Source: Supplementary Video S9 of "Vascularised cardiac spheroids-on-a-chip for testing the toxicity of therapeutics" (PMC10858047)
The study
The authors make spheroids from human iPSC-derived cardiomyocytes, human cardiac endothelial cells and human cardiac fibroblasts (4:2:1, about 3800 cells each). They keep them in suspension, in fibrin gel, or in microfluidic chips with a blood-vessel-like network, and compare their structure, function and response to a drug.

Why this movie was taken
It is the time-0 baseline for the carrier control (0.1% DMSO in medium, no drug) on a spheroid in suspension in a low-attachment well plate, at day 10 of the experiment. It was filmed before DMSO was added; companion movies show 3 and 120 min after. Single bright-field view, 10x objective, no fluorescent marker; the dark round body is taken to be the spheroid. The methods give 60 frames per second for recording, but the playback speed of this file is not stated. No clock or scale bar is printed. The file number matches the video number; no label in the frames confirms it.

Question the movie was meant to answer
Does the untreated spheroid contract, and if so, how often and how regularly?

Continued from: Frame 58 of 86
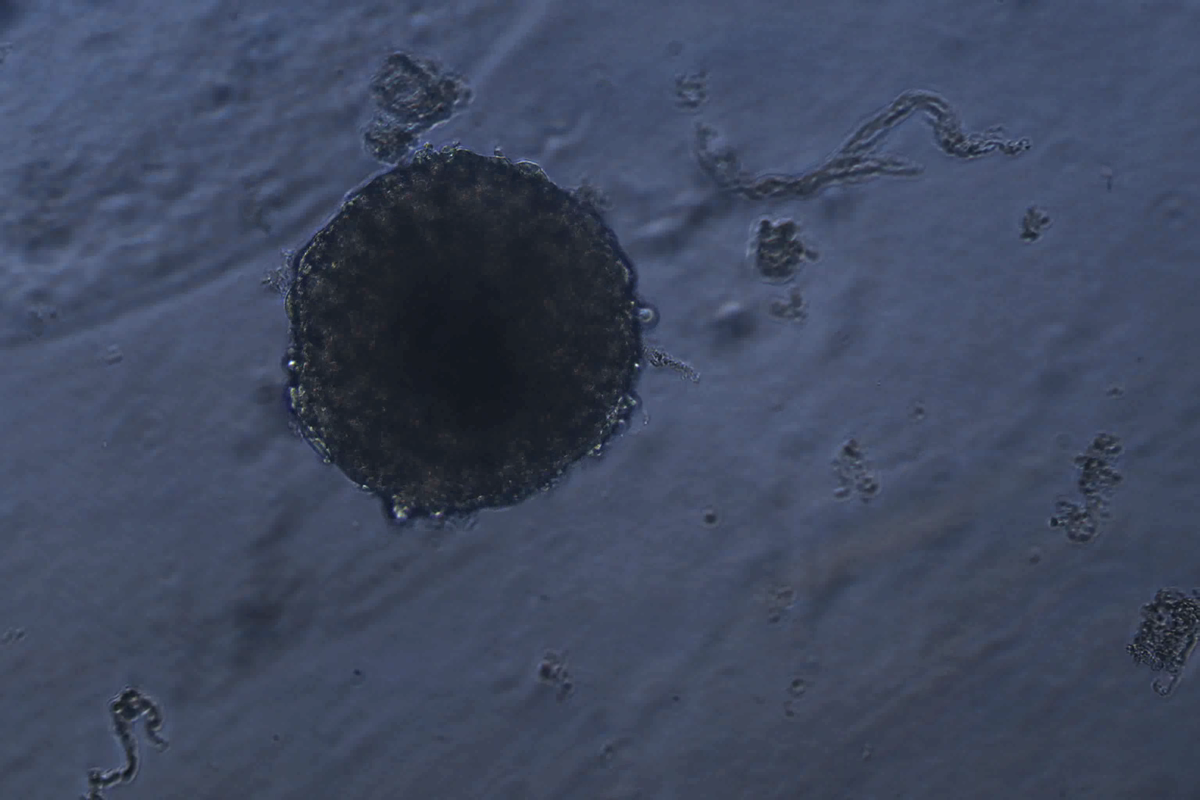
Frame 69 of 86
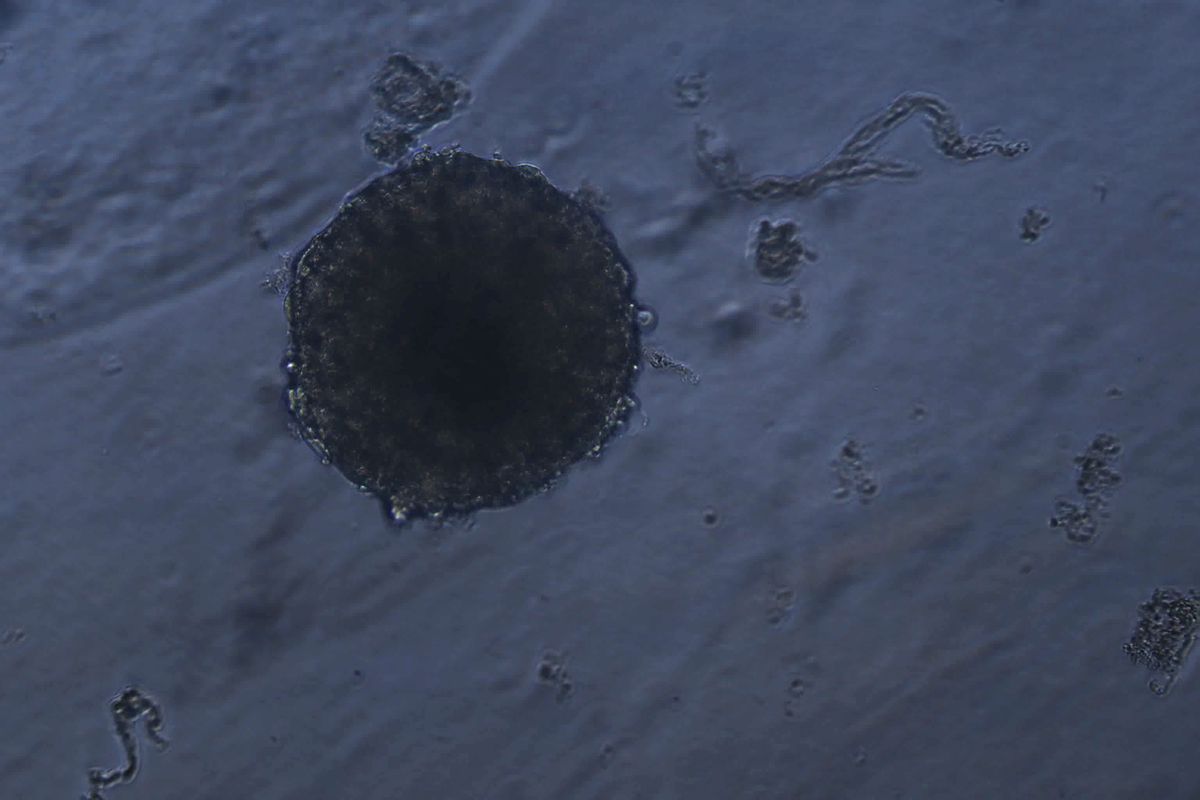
The spheroid completes another spontaneous beat with the same mechanics, so the cardiomyocytes are still excitable and still mechanically joined through the tissue. After frame 58 it finishes recoiling and rests from about 61 to 64. At 65 the far pole alone is drawn inward by almost 1% of the diameter, while the clump-side pole and bleb-bearing flank are still. By 66-67 the far pole has moved about 2% and the whole body has followed toward the clump, nudging it. At 68 the far pole is about halfway back with the clump side still displaced, and by 69 all parts are nearly back.

This is a clear view of the order: local shortening at the far pole first, displacement of the whole body second. Excitation starting there, or more muscle or freedom of movement there, could each produce it.

This contraction follows the one near 55 by about 11 frames, close to the earlier spacing. Six intervals from 6 to 66 average 10 frames. That supports a fairly regular rhythm, probably set by spontaneously depolarising cardiomyocytes and spread through gap junctions. One-frame differences are at the sampling limit, so they do not show true beat-to-beat variability.

The spheroid's relaxed size and its attached rim cells are unchanged, giving no sign of fatigue or tissue loss.

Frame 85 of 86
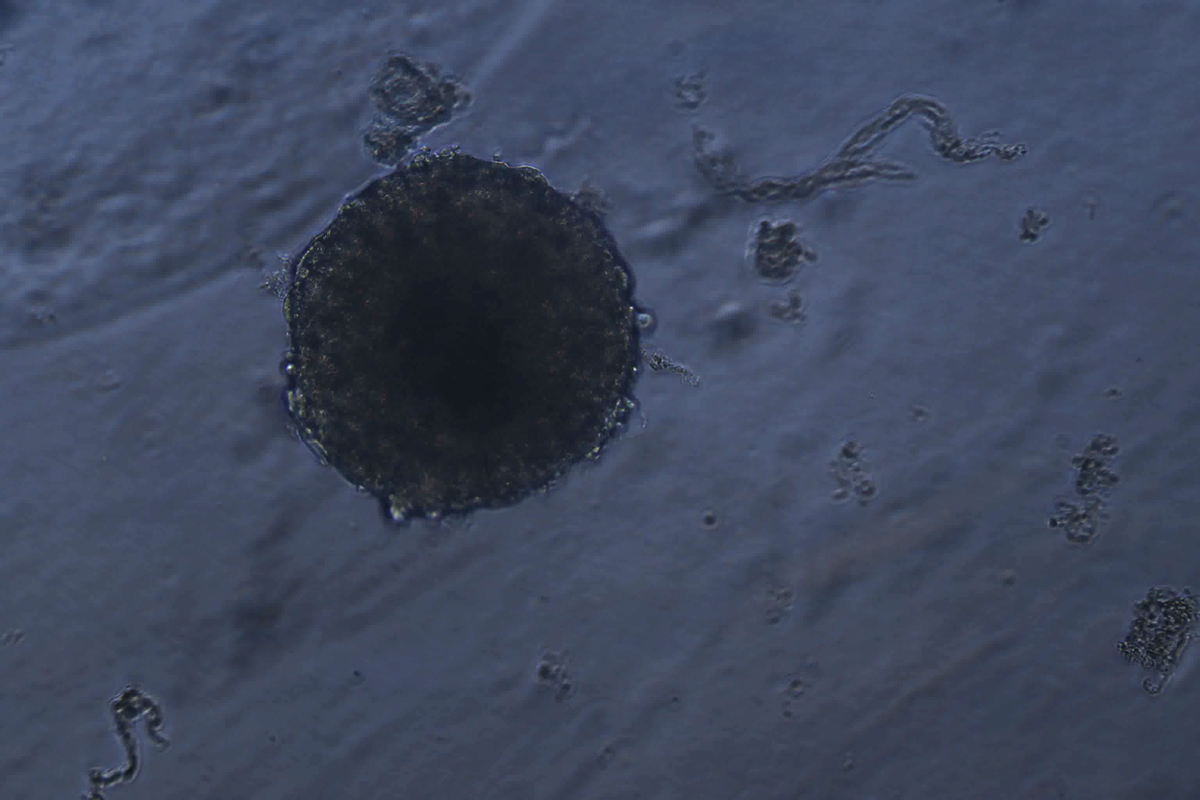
The cardiomyocytes complete one more beat and then appear to start another, so the spheroid enters the DMSO test contracting spontaneously. It is relaxed at frame 75. By 76 the far pole has pulled toward the clump by about 2% of the diameter with the rest of the body following, and it stays shortened at 77 as the bleb-bearing flank moves outward. The far pole has largely recoiled by 79, the flanks and clump-side pole settle more slowly, and the tissue is still at 83-84. At 85 the far pole edges inward by about a third of a percent while the clump-side pole and debris do not move. Earlier beats began with the same small local pull, so this is probably the onset of the next contraction.

The contraction at 76 follows the one at 66 by about 10 frames. Seven intervals from 6 to 76 average 10 frames, supporting a nearly regular rhythm, probably from stable pacemaking in coupled cardiomyocytes. The new onset at 85, about nine frames after the last, fits that spacing.

The similar pull and full recovery show no fading of contraction. Beats per minute still need the true frame rate.

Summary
Cardiomyocytes in this spheroid contract spontaneously as part of one mechanically joined body. From other work, action potentials pass between such cells through gap junctions, and the calcium that enters activates myosin. Calcium removal and elastic recoil then restore the shape. Here only the motion is visible.

Eight full beats are seen, with the far pole (opposite the adjoining clump) most contracted near frames 6, 16, 25, 36, 46, 55, 66 and 76, and a ninth probably begins at 85. Each beat has an order. The far pole pulls inward first, seen alone at frames 5, 44 and 65. The whole spheroid then shifts toward the clump and nudges it. The far pole recoils first and the flanks and clump side follow about a frame later. The far pole moves about 1.5-2% of the diameter, but the clump-side pole moves the same way by about 1-1.5%, so true shortening along this axis is only about 1%. Distant debris does not join in, so this is not stage motion.

Between frames 1 and 85 the resting spheroid and its clump also shift by about 4% of its diameter, mostly in the first half. Relaxed size stays the same within about 1%, so this is displacement without lasting shortening.

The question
The movie answers the question partly. It clearly shows that the untreated spheroid contracts: compare rest at frame 4 with contraction at 6, and the pull at 76-77 with rest at 83-84. Eight beats give seven intervals of about 9-11 frames (mean 10), with no missed beat and no loss of amplitude, so the rhythm is regular to within one frame.

Beats per minute cannot be given. At 60 frames per second the rate would be about 360, implausibly fast. About every fourth frame repeats the one before, in this file and in the companion recordings before, 3 min and 120 min after DMSO that could be compared, so the files have been resampled. Similar spheroids beat at about 2 Hz at day 10 and 1 Hz at day 30 [PMC7033479]; that would correspond to 10-20 file frames per second here, but it is no measurement of this spheroid. Eight beats also cannot exclude occasional irregularity.

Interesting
1. The far pole leads both pull and recoil. Excitation beginning there, more or better aligned muscle there, or tethering of the other side by the clump could explain this. I am confident of the order, not its cause. Imaging calcium or voltage, staining for alpha-actinin, and then detaching the clump would separate these.

2. Much of each beat is whole-body displacement rather than shortening. A beat amplitude read from one edge would overstate fractional shortening, perhaps by half or more, and would change if the spheroid settled differently before and after DMSO. Confidence in the displacement is high. Measuring opposite edges together in all three recordings would test its effect on the drug comparison.

3. The spheroid and its clump shift together between beats. Distant debris also creeps, but in different directions at different sites, so the stage did not simply move. Medium flow or settling in the well is likely; beating nudging a loosely held spheroid is possible. Confidence that they shift is high; in beat-driven movement, low. Filming with tracer beads, before and after blocking myosin with blebbistatin, would test it.

